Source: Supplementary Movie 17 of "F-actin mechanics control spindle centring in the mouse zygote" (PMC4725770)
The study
The authors film living one-cell mouse embryos, made by in vitro fertilization, through the first embryonic division. They use drugs and injected constructs to test what sets the position of the maternal and paternal chromosomes in the cell.

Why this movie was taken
It tests the contribution of microtubules during metaphase. The embryo was treated with 1 µM nocodazole, a drug that depolymerizes microtubules, added in metaphase. It expresses histone-RFP, which labels the chromosomes (magenta in the frames; Z-projection over 20 µm), overlaid on a grey transmitted-light image. Microtubules are not shown. Single panel, 7 frames, one picture every 30 minutes; no clock is printed. The caption says the series runs from nuclear envelope breakdown but also that the drug was added in metaphase, so the exact stage of the first frame is unsure. Scale bar 10 µm. Embryos were cultured at 37 °C.

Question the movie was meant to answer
Where are the chromosomes in the cell over time, and how do they behave, when nocodazole is added in metaphase?

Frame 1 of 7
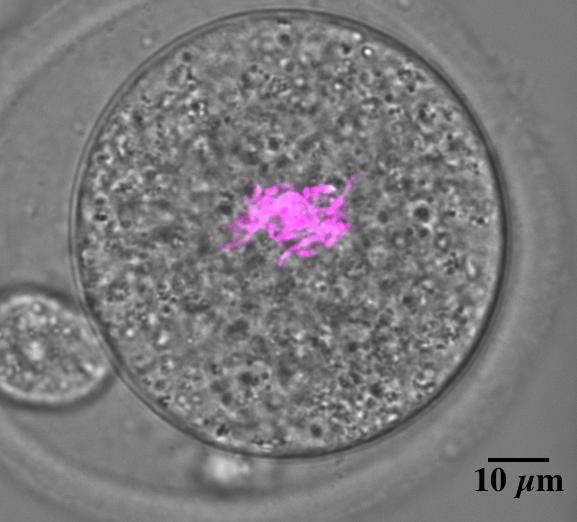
The one-cell mouse embryo has brought its maternal and paternal chromosomes into one central territory and is in mitosis: histone-RFP marks condensed, thread-like chromosomes lying free in granular cytoplasm, and no pronuclear outline remains. The cell is about 70 µm across and sits inside its zona pellucida with a polar body beside it.

After fertilization the two pronuclei form near the periphery and move inward. Mouse zygotes lack centrioles, so many acentriolar organizing centres and self-organizing microtubules build two adjacent spindles, one around each parental set, which align and look like one by metaphase [PMC8563290]. Spindle position matters because it sets the cleavage plane, and a central spindle gives two equal daughters. Actin and myosin in the cytoplasm and cortex could also move or hold the chromosomes, so removing microtubules with nocodazole tests whether the central position survives without them.

The chromosomes lie about 3.4 µm from the cell centre, in a loose group about 20 by 12 µm with long arms projecting outward. Looseness alone does not rule out metaphase: in this study's untreated embryo the last plate before anaphase is also about 20 µm wide with projecting arms. In an embryo given nocodazole near nuclear envelope breakdown, the two sets stay about 18 µm apart for three hours. The single group here therefore probably formed while microtubules still worked, which places this frame in late prometaphase or metaphase, or just after the drug began to act. Microtubules are unlabelled, so these cannot be separated. The cell is round, with no furrow.

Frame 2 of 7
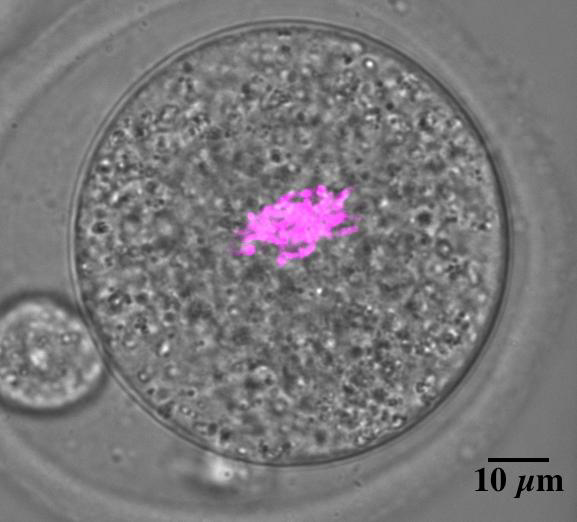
The chromosomes draw in their long arms and regroup where they are, near the cell centre, and the embryo remains in mitosis. Several of the long histone-RFP threads of the first frame have withdrawn and those left look blunter, so the cluster has a more compact, oblong outline about 20 µm long. Continued condensation under high Cdk1 could shorten arms. Equally, arms that spindle forces had stretched could relax as nocodazole removes the microtubules: with microtubules intact, chromosomes in this study's cytochalasin-only embryo show long, fine, parallel arms, whereas with nocodazole added they are shorter and blunt. The signal is too close to saturation to say whether the arms themselves thickened.

The long axis of the group turns by more than 10°, while the granules around it keep their arrangement and turn by less than 1°, so the chromosomes are still rearranging independently of the cytoplasm. Granules beside the group's broad faces move toward it by about 0.4 µm, a small shift that would fit a shrinking spindle but does not prove one.

The cluster remains about 3.4 µm from the cell centre, so 30 minutes brought no clear net displacement. No anaphase or furrow is visible, but this is too early to call arrest, because first mitosis in untreated mouse zygotes is itself long, 90–120 minutes [PMC5575289].

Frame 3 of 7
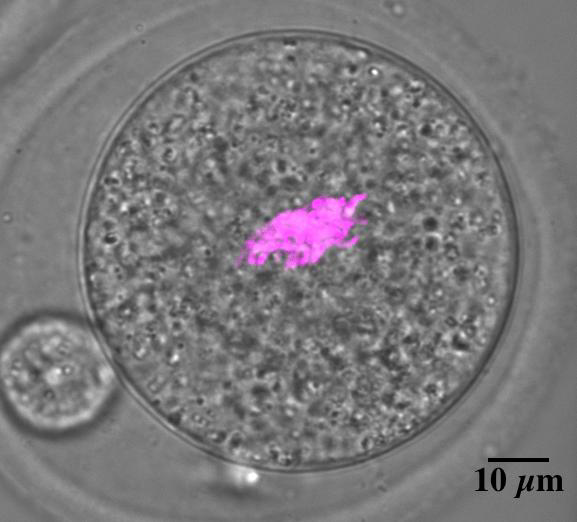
The chromosomes draw closer together without leaving the middle of the cell, and the zygote is still in mitosis about an hour into the series. Histone-RFP now forms a denser band, roughly 23 by 9 µm, and many arms that were separate 30 minutes ago merge into its body, though several still project from its sides and ends. Relative to the cell outline, which shifted as a whole, the band remains about 3 µm from the centre, so there is again no clear net displacement.

The elongated shape could be a loose plate seen nearly side-on, held by remaining spindle microtubules. It could also be condensed chromosomes clumping after their spindle was lost, with the surrounding cytoplasm probably limiting their spread. The sisters have not separated into two groups and the cortex shows no furrow, so anaphase has not begun. Checkpoint arrest is plausible under nocodazole, but this elapsed time does not yet establish it.

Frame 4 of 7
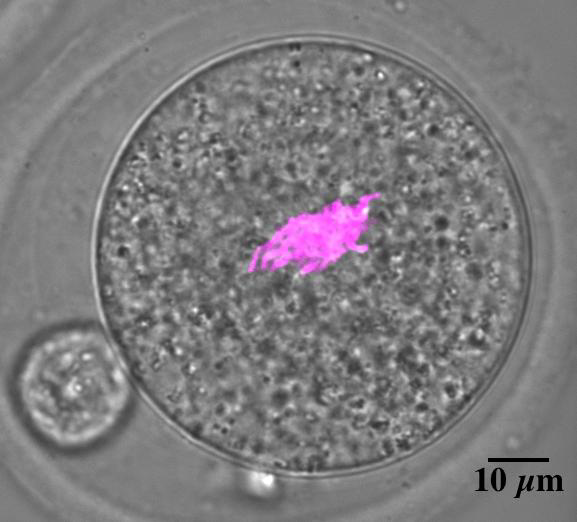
The chromosome mass has almost stopped rearranging and stays near the centre of a zygote still in mitosis about 90 minutes into the series. The histone-RFP band is about 25 µm long, and two arms at one end remain in nearly the same places. At the opposite end, several arms now stand out as a parallel fringe, a small local change. Relative to the cell outline, the band lies about 3 µm from the centre, no clear displacement.

The surrounding granules keep their neighbours across these 30 minutes: the cytoplasm shifts and turns as one body by about 2.5°, and the chromosomes turn with it by about the same angle and slip past it by only 0.3–0.4 µm. Nothing is stirring the mass or driving it through the cytoplasm. That fits chromosomes without working spindle microtubules, embedded in crowded, solid-like cytoplasm, but a stable, imperfectly aligned spindle could look similar. Staying put also does not show whether actin actively holds them or nothing is pushing them. With no sister separation or furrow, checkpoint delay remains plausible but unproven, since normal first mitosis can last about two hours.

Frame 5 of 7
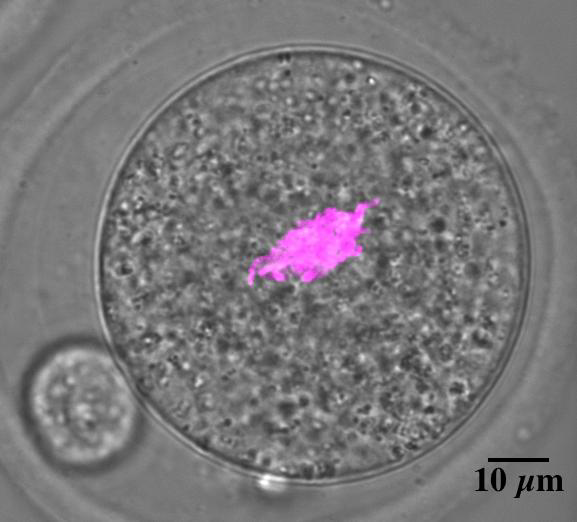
The zygote remains in mitosis two hours into the series, its chromosomes still close to the cell centre and carried along with the cytoplasm. Relative to the cell outline, the histone-RFP band lies about 3 µm from the centre, unchanged within measurement error, with a length near 25 µm. Its tilt changes by about 4–5°, and most of this is shared, because the surrounding granules turn about 3° the same way as one body; the chromosomes slip past them by only about 0.2 µm.

Small changes occur only at the edges. One of the two arms that had persisted at one end has largely drawn into the body, and at the opposite end the parallel fringe has mostly merged, leaving one curved arm outside. Individual arms therefore still move by a micrometre or two while the mass keeps its overall size. Local clumping could draw them in without a spindle, though residual microtubules or a change in arm angle within the projection could look the same.

The sisters remain together and the cortex is unfurrowed. Untreated zygotes finish first mitosis in about 90–120 minutes [PMC5575289], and these chromosomes were already gathered in the first frame, so a checkpoint delay from unattached kinetochores becomes more likely, with the starting stage still uncertain.

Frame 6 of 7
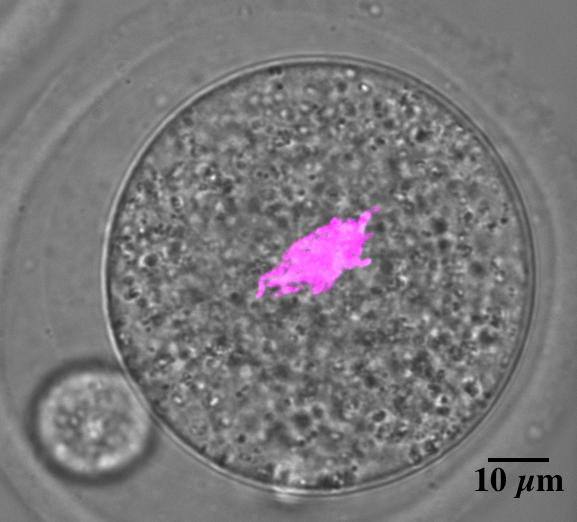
The zygote stays in mitosis two and a half hours into the series, and its chromosomes still sit near the middle without separating. Relative to the cell outline, the histone-RFP mass remains about 3 µm from the centre and about 25 µm long. It has tilted by about 4°, and the surrounding granules turn by the same angle in the same direction, so the chromosomes are not turning within the cytoplasm; chromosomes and cytoplasm rotate together inside the zona. Only edge arms move: one now projects more clearly from the side, and gaps separate arms at the opposite end.

The undivided mass and unfurrowed cortex strengthen the case for checkpoint arrest: kinetochores without microtubules would keep APC/C inhibited, preserving cohesion and high Cdk1. In other work, zygotes in a lower nocodazole dose, 266 nM, had no spindle and stayed arrested in mitosis [PMC10965688], so the spindle is probably gone here too. If so, central position can persist without it. Movement in step with the granules fits confinement in a solid-like cytoplasm, but an actin network spanning the cytoplasm could couple them in the same way; this movie cannot separate the two.

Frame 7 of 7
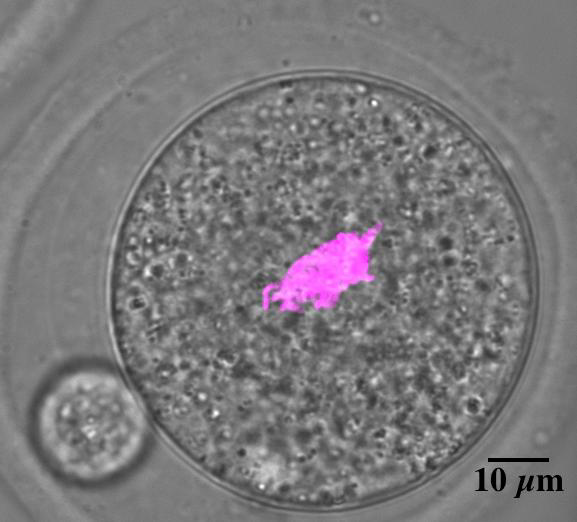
The zygote remains in mitosis three hours into the series, with its chromosomes still undivided and central. Relative to the cell outline, which shifted by 2–3 µm, the histone-RFP mass stays about 3 µm from the centre, with nearly the same tilt and a length near 24 µm. Only its edges change: the side arm partly merges into the body, and an arm at the opposite end bends into a hook. The surrounding granules also hold their arrangement, turning back by about 1° as one body, and the chromosomes slip past them by only about 0.3 µm. The cytoplasm is therefore not flowing around the mass on this time scale, although faster jiggling between frames would not be seen.

No anaphase, furrow or re-formed nucleus appears across the series. This outlasts a typical first mitosis, making checkpoint arrest the best explanation, though no checkpoint marker is shown.

Assuming nocodazole removed the spindle, microtubules are not needed to keep already central chromosomes there for hours. The movie does not test how they first reached the centre, or whether actin holds them or they simply stay embedded in cytoplasm that does not move past them.

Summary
In the mouse zygote, two adjacent acentriolar spindles form around the parental chromosome sets and align into what looks like one by metaphase [PMC8563290]; its position sets the cleavage plane. In this movie both sets already form one loose histone-RFP group near the middle of the cell at 0 min, most likely in late prometaphase or metaphase, or just as the drug began to act. By 30 min long arms have drawn in and the group has reoriented by more than 10° within nearly unturned cytoplasm. By 60 min it is an elongated band. From 60 to 180 min the band stays about 24–25 µm long and only individual arms bend or merge. Its tilt changes by about 10° in total, but the granular cytoplasm turns about 8° with it, so chromosomes and cytoplasm move as nearly one body. The chromosomes stay about 3 µm from the cell centre throughout. No anaphase, furrow or nuclear re-formation occurs in three hours, longer than the usual 90–120 minutes [PMC5575289]. This is probably spindle checkpoint arrest: unattached kinetochores would keep APC/C inhibited, preserving cohesion and high Cdk1. The early tightening could be continued condensation or relaxation of the chromosomes as the spindle was lost.

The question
The chromosomes stay together near the cell centre and do not separate while the zygote is in nocodazole. Frames 1–7 show the position, frames 3–7 the stable band, and frames 5–7 the probable delay. The movie clearly answers where the chromosomes are in this embryo, within a projection that hides depth. It answers the role of microtubules only partly: if the drug removed the spindle, as a lower dose does in other zygotes [PMC10965688], microtubules are dispensable for keeping central chromosomes in place. Microtubule loss is not shown and the time of drug addition is unclear. The study's companion embryos help. The untreated one begins anaphase between 120 and 150 min after a frame with an intact pronucleus. One given nocodazole near nuclear envelope breakdown keeps two chromosome sets about 18 µm apart for three hours. Gathering into one group therefore probably needs microtubules, while staying central afterwards does not. This movie alone does not test actin.

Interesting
First, the chromosomes and cytoplasm behave like one body. Granules keep their neighbours over every 30-minute interval; after 60 min the chromosomes slip past them by only 0.2–0.4 µm per interval and largely share their rotation. In the untreated embryo the granule pattern is less well preserved and is lost by anaphase. The observation is strong in this embryo; the cause is uncertain, because a crowded cytoplasm or an actin network could both hold them. An embryo given cytochalasin D and nocodazole together also keeps its granules and chromosomes in place for 45 min, which favours passive confinement, although that movie is short. Tracking beads of chromosome-mass size under each drug would test it.

Second, the small offset from the centre is neither corrected nor clearly enlarged, and its direction turns with the cell. This hints that restoring forces are weak after spindle loss. Confidence is low to moderate, given the projection; displacing chromosomes and tracking them in 3D, with and without actin or myosin inhibitors, would test it.

Third, rearrangement is concentrated in the first hour. Between 0 and 30 min the group reorients on its own, and granules beside its broad faces move in by about 0.4 µm; both fade after 60 min. A spindle collapsing as the drug takes hold would explain this, but condensation or a cell-shape change could contribute. Confidence is low; tubulin imaging during drug addition would test it.

